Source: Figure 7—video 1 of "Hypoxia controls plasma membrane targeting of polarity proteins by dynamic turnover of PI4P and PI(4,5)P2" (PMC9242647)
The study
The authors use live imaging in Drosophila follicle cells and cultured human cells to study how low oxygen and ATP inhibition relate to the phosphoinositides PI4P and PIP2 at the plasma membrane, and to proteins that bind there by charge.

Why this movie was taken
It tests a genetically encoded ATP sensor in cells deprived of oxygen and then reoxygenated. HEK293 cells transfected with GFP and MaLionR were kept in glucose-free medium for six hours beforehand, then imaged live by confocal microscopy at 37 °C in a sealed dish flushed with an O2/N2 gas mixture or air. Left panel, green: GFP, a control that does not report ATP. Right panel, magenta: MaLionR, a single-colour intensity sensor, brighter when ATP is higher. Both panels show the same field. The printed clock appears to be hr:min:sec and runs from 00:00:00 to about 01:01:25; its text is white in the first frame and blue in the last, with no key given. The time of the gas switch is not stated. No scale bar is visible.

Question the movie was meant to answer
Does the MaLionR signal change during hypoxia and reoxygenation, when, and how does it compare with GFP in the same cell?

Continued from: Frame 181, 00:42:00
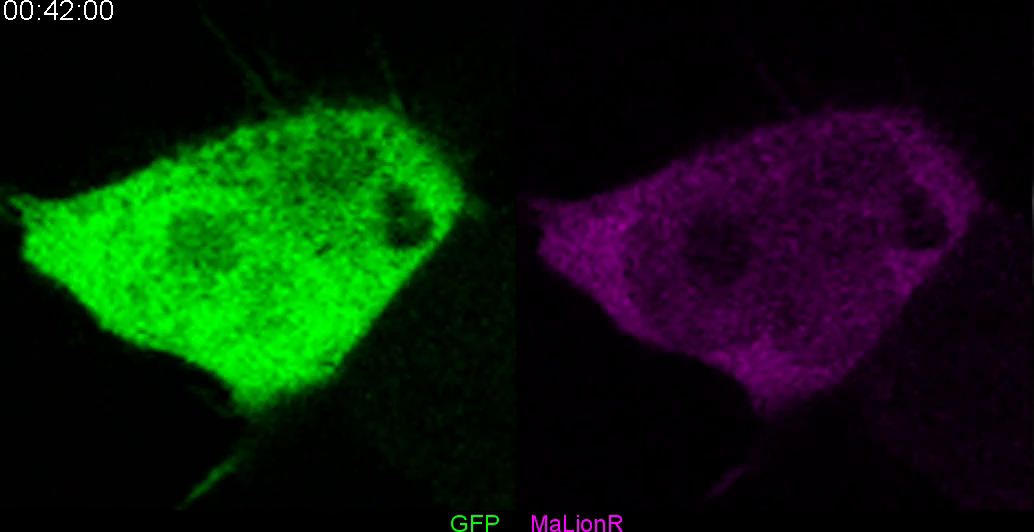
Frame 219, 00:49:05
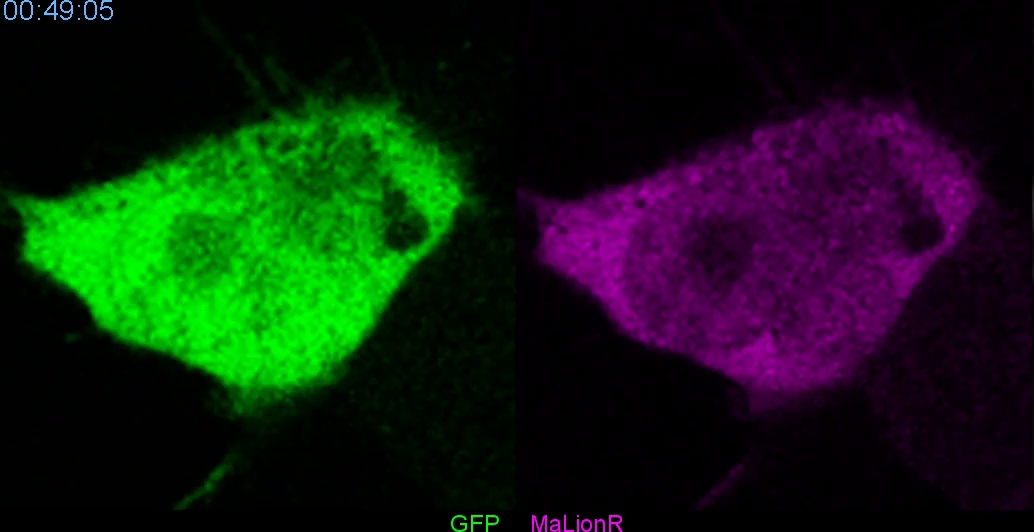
The cell begins to restore its ATP. MaLionR stays low through 00:47:51, is already up by about a sixth at 00:48:28, and rises further by 00:49:05 in the pointed end, the wedge near the stalk, around the vacuoles, the nucleus and the stalk itself. The weakly expressing neighbour brightens slightly too, while GFP changes little. Reoxygenation is the likely cause: between 00:45:00 and 00:46:00 the clock text changes colour, and from then on images come every 37 seconds instead of every minute, probably marking the switch to air. The two to three minutes' lag would fit oxygen reaching the cells through the medium. Mitochondria could then resume electron transport and drive ATP synthase.

The signal is already climbing two to three times as steeply as it fell at its fastest, so the mitochondria were probably intact and short only of oxygen. The return makes bleaching an unlikely cause of the earlier loss, though pH recovery could contribute. By 00:49:05 only about a quarter to a third of the lost signal is back, so this is the first phase.

The vacuoles shift against each other and small excluded compartments sharpen near the pointed end, but the cell keeps its overall shape.

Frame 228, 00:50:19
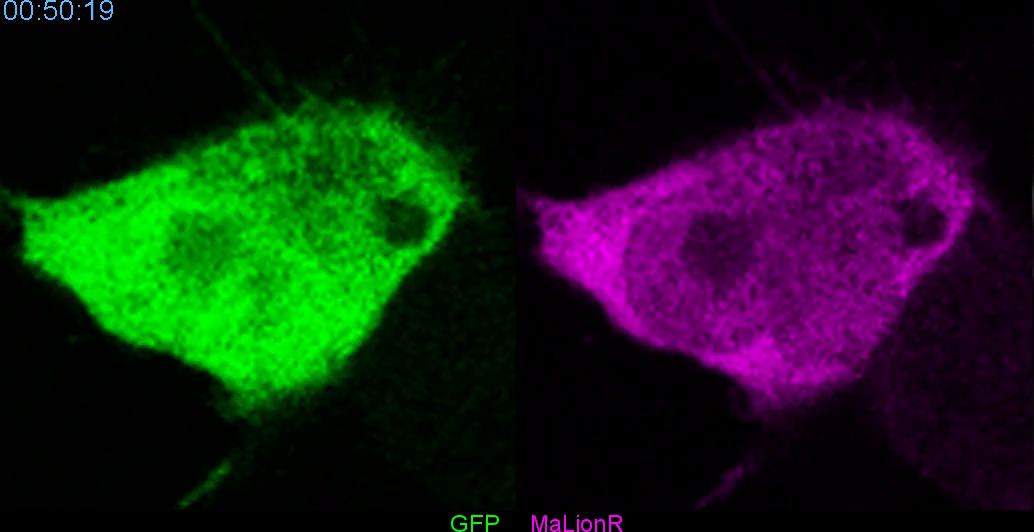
The cell keeps recharging its ATP, and fast: MaLionR steps up at 00:49:42 and again by 00:50:19 in the pointed end, the wedge near the stalk, the rim around the vacuole, the nucleus and the stalk. GFP is steady or slightly weaker, notably along the free edge near the vacuole. The opposite trend there argues against a focus change producing the rise.

Oxygen has probably restarted respiration, and the ADP and phosphate built up during hypoxia would then drive ATP synthase hard. Such a quick recovery suggests the cell kept much of its adenine nucleotide pool, with adenylate kinase probably helping return AMP to use. The nucleus brightens along with the cytoplasm, again fitting one shared pool; its edge sharpens because the sensor-rich cytoplasm gains more signal. A pH contribution remains possible.

The second vacuolar lobe disappears by 00:49:42, leaving one round vacuole. Given the earlier reversals, it has more likely left the section than fused.

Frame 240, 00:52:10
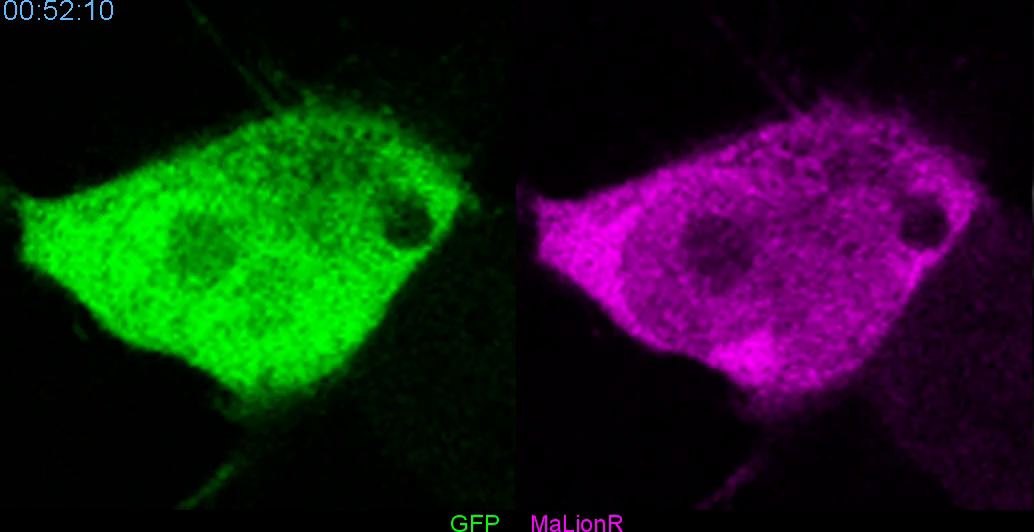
The cell is still rebuilding its ATP. MaLionR climbs further between 00:50:19 and 00:52:10 in the pointed end, the wedge near the stalk and the nucleus, while GFP stays level. The climb is slowing: about four fifths of the signal lost during the fall is back by 00:52:10, roughly four minutes after the rise began, still much faster than the fall. Mitochondria are probably rephosphorylating the accumulated ADP while ion pumps and other consumers draw on the new ATP, so the net gain shrinks as supply and demand come closer.

The stalk probably shares in the recovery. Its MaLionR signal is no brighter and slightly more diffuse by 00:52:10, but GFP there drops by about a fifth, so the thin process has probably thinned or moved partly out of the section while the sensor remaining in view glows more strongly.

Small compartments excluding both probes sharpen along the free edge, and the vacuole bulges at 00:51:33, then rounds up. This may be renewed membrane movement, or a small focus shift.

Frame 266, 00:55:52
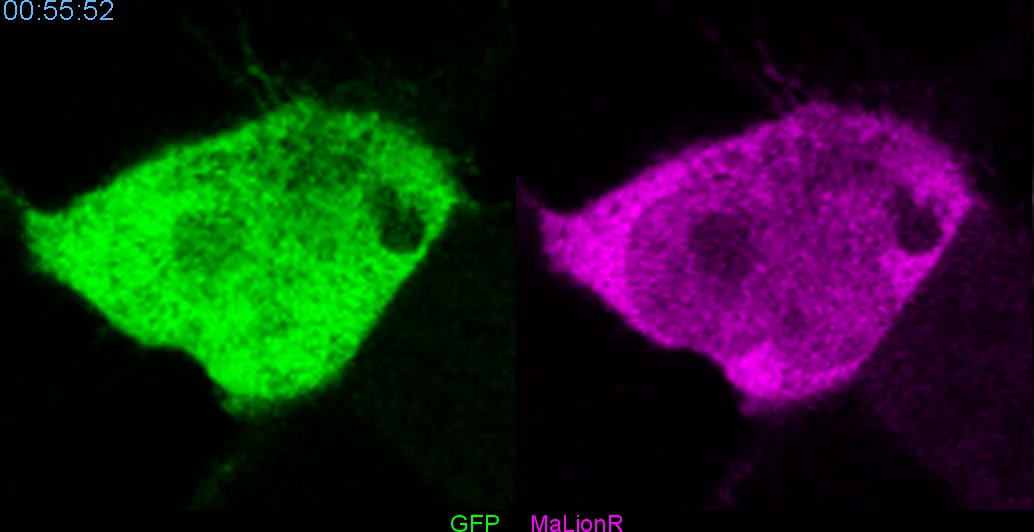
The cell's ATP recovery levels off. After the steep rise up to minute 52, cell-wide MaLionR gains only a little more, peaks between 00:53:24 and 00:54:38 at about 90% of its level before the fall, and is nearly unchanged at 00:55:52; GFP is steady too. The brightest cytoplasm is below the display limit, so this flattening is probably real. Renewed respiration may now match consumption.

The cell's mechanics become more active than during low ATP. The pointed end draws in slightly, the margin between it and the stalk curves inward more deeply, and the long straight protrusion on the free edge gives way to several wavy ones. The stalk fades in both probes, so it has probably thinned or left the section rather than lost ATP. Restored ATP could be powering actomyosin contraction and actin turnover, but timing alone does not prove this.

The second vacuolar lobe returns by 00:53:24 and stays against its partner, again arguing that its earlier disappearance was not fusion. Cytoplasm also widens between nucleus and neighbour beside the vacuoles, probably as the nucleus or section shifts.

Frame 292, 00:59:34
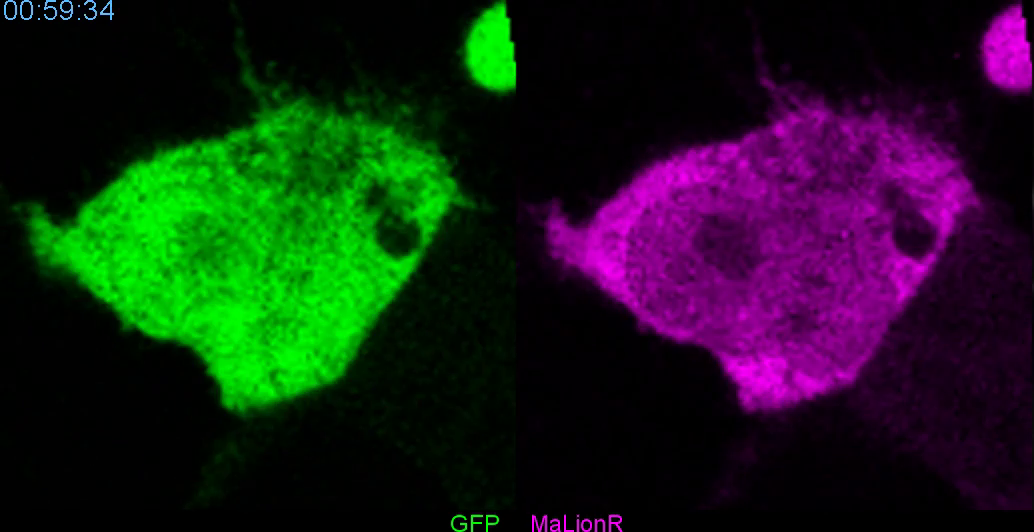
The cell keeps most of its recovered ATP signal but does not hold it perfectly level. MaLionR slips by about 6% between 00:55:52 and 00:59:34, at the pointed end and in the nucleus as well, while cell-wide GFP drops by only about 1%. ATP may be settling to a lower level as renewed work draws on it; bleaching under the faster imaging, a pH change or a shifted section could contribute. The loss is far smaller and slower than the hypoxic fall.

The cell's edge keeps remodelling, and its outline in the section shrinks by nearly 4%. The pointed end narrows behind its tip, which becomes a ragged hook by 00:59:34, so the body is probably contracting while the tip stays anchored. The rounded base by the stalk becomes angular by 00:57:06, and fine protrusions form a denser fringe on the free edge. Restored ATP could be powering this actomyosin work.

Beyond the free edge, a separate structure rich in both probes enters the field at about 00:57:43 and becomes a large, smooth-edged dome within the last 37 seconds. It is probably a bleb from, or part of, another expressing cell; a drifting rounded cell would look similar.

The vacuoles stay paired, their boundary blurring and returning, again favouring docking.

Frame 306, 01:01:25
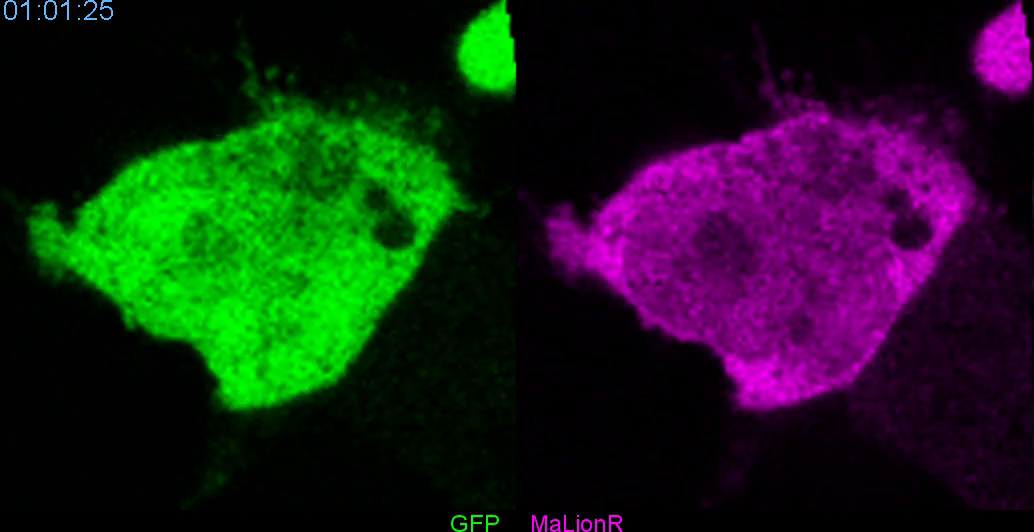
The cell ends the movie with much of its ATP signal restored but not all: MaLionR is far above its hypoxic low yet at about 84% of its level before the fall, below the peak of about 91% it reached near 00:54:00. It changes little over these last two minutes, with GFP steady. MaLionR weakens in the pointed end and wedge by 01:01:25. The nuclear border blurs at the same time and GFP also weakens at the pointed end, so a shifted section or thinning probably explains part of that local change. The slow decline since the peak, without matching loss of GFP, may be ATP settling after recovery, some bleaching or pH.

The ragged hook at the pointed end becomes a blunter, frilled lobe, probably through continued actin remodelling. The two vacuoles sharpen into distinct, touching compartments, again favouring docking over fusion. The neighbouring dome advances only slightly, so its rapid expansion has slowed.

Overall, MaLionR held for about 24 minutes, fell mostly over the next ten, stayed low, then recovered mostly within three to four minutes after the probable return of air, while GFP changed little. This fits reversible, oxygen-dependent ATP supply, with any pH contribution unresolved.

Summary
The HEK293 cell balances ATP use against mitochondrial supply, with little glycolytic backup after six hours without glucose. MaLionR stays bright for about 24 minutes, starts to weaken at 00:24:00–00:25:00, passes half its loss at about 00:29:00 and flattens near 00:37:00 at roughly 35% of its earlier level, in cytoplasm and nucleus alike, while GFP changes by only 2%. ATP use probably exceeds supply once oxygen limits respiration. The signal then stays low until 00:47:51, either because the cell has reached a lower energy balance or because the sensor is near its floor. MaLionR begins to rise by 00:48:28 and completes most of the climb in about three minutes, against ten for the fall, probably as mitochondria resume respiration. It peaks near 00:54:00 at about 91% of its level before the fall and slips to about 84% by 01:01:25, so recovery is partial. The cell stays spread through low ATP without obvious swelling or blebbing. Its margin and vacuoles move actively at first, quiet at low ATP, and the margin becomes active again after recovery, when the body draws in by about 5% and the stalk nearly disappears from the section.

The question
Yes for the signal, partly for its cause. MaLionR changes reversibly: it falls from about 00:25:00, stays low from about 00:37:00 to 00:47:51, then rises from 00:48:28 to about 00:53:00. GFP in the same cell stays nearly constant throughout, so focus or cell shape cannot easily explain the changes, and the weakly expressing neighbour follows the same course. Tying this to oxygen is less certain. Between 00:45:00 and 00:46:00 the clock changes colour and imaging becomes faster; a hypoxia movie of follicle cells from the same study shows the same change just before its membrane probes recover, so it probably marks reoxygenation. The start of hypoxia is unknown. One main cell, some display saturation early on, and possible pH effects prevent measurement of ATP concentration, although MaLion sensors are described as having low pH sensitivity [PMC9221525].

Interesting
1. The cell's margin barely moves at low ATP, then contracts and grows ragged after ATP returns. It was also mobile before the fall, but then it was spreading. Reactivated actomyosin could cause this; calcium entry or reoxygenation stress are alternatives. A cell recovering from ATP inhibitors in a companion movie also rounds up and blebs. The sequence is clear, its cause is not. Image F-actin and myosin with MaLionR, with and without a ROCK inhibitor, alongside cells kept in air.

2. MaLionR recovers quickly but stops short of its earlier level, then declines slowly while GFP holds. The cell may have lost adenine nucleotides, mitochondria may be impaired, or renewed work may draw ATP down; bleaching, pH or focus could also contribute. The shortfall is clear, its cause is not. Measure ATP, ADP and AMP biochemically, use a pH sensor, and image continuously oxygenated controls.

3. Two vacuoles repeatedly touch, overlap, separate and move around each other, but keep almost the same arrangement from about 00:35:00 until recovery begins. Tethering without fusion, with ATP-dependent movement, could explain this. Repeated contact is moderately secure, ATP dependence is weak. Image z-stacks with Rab5, Rab7 or LAMP1 markers and a fluid-phase dye while inhibiting respiration.

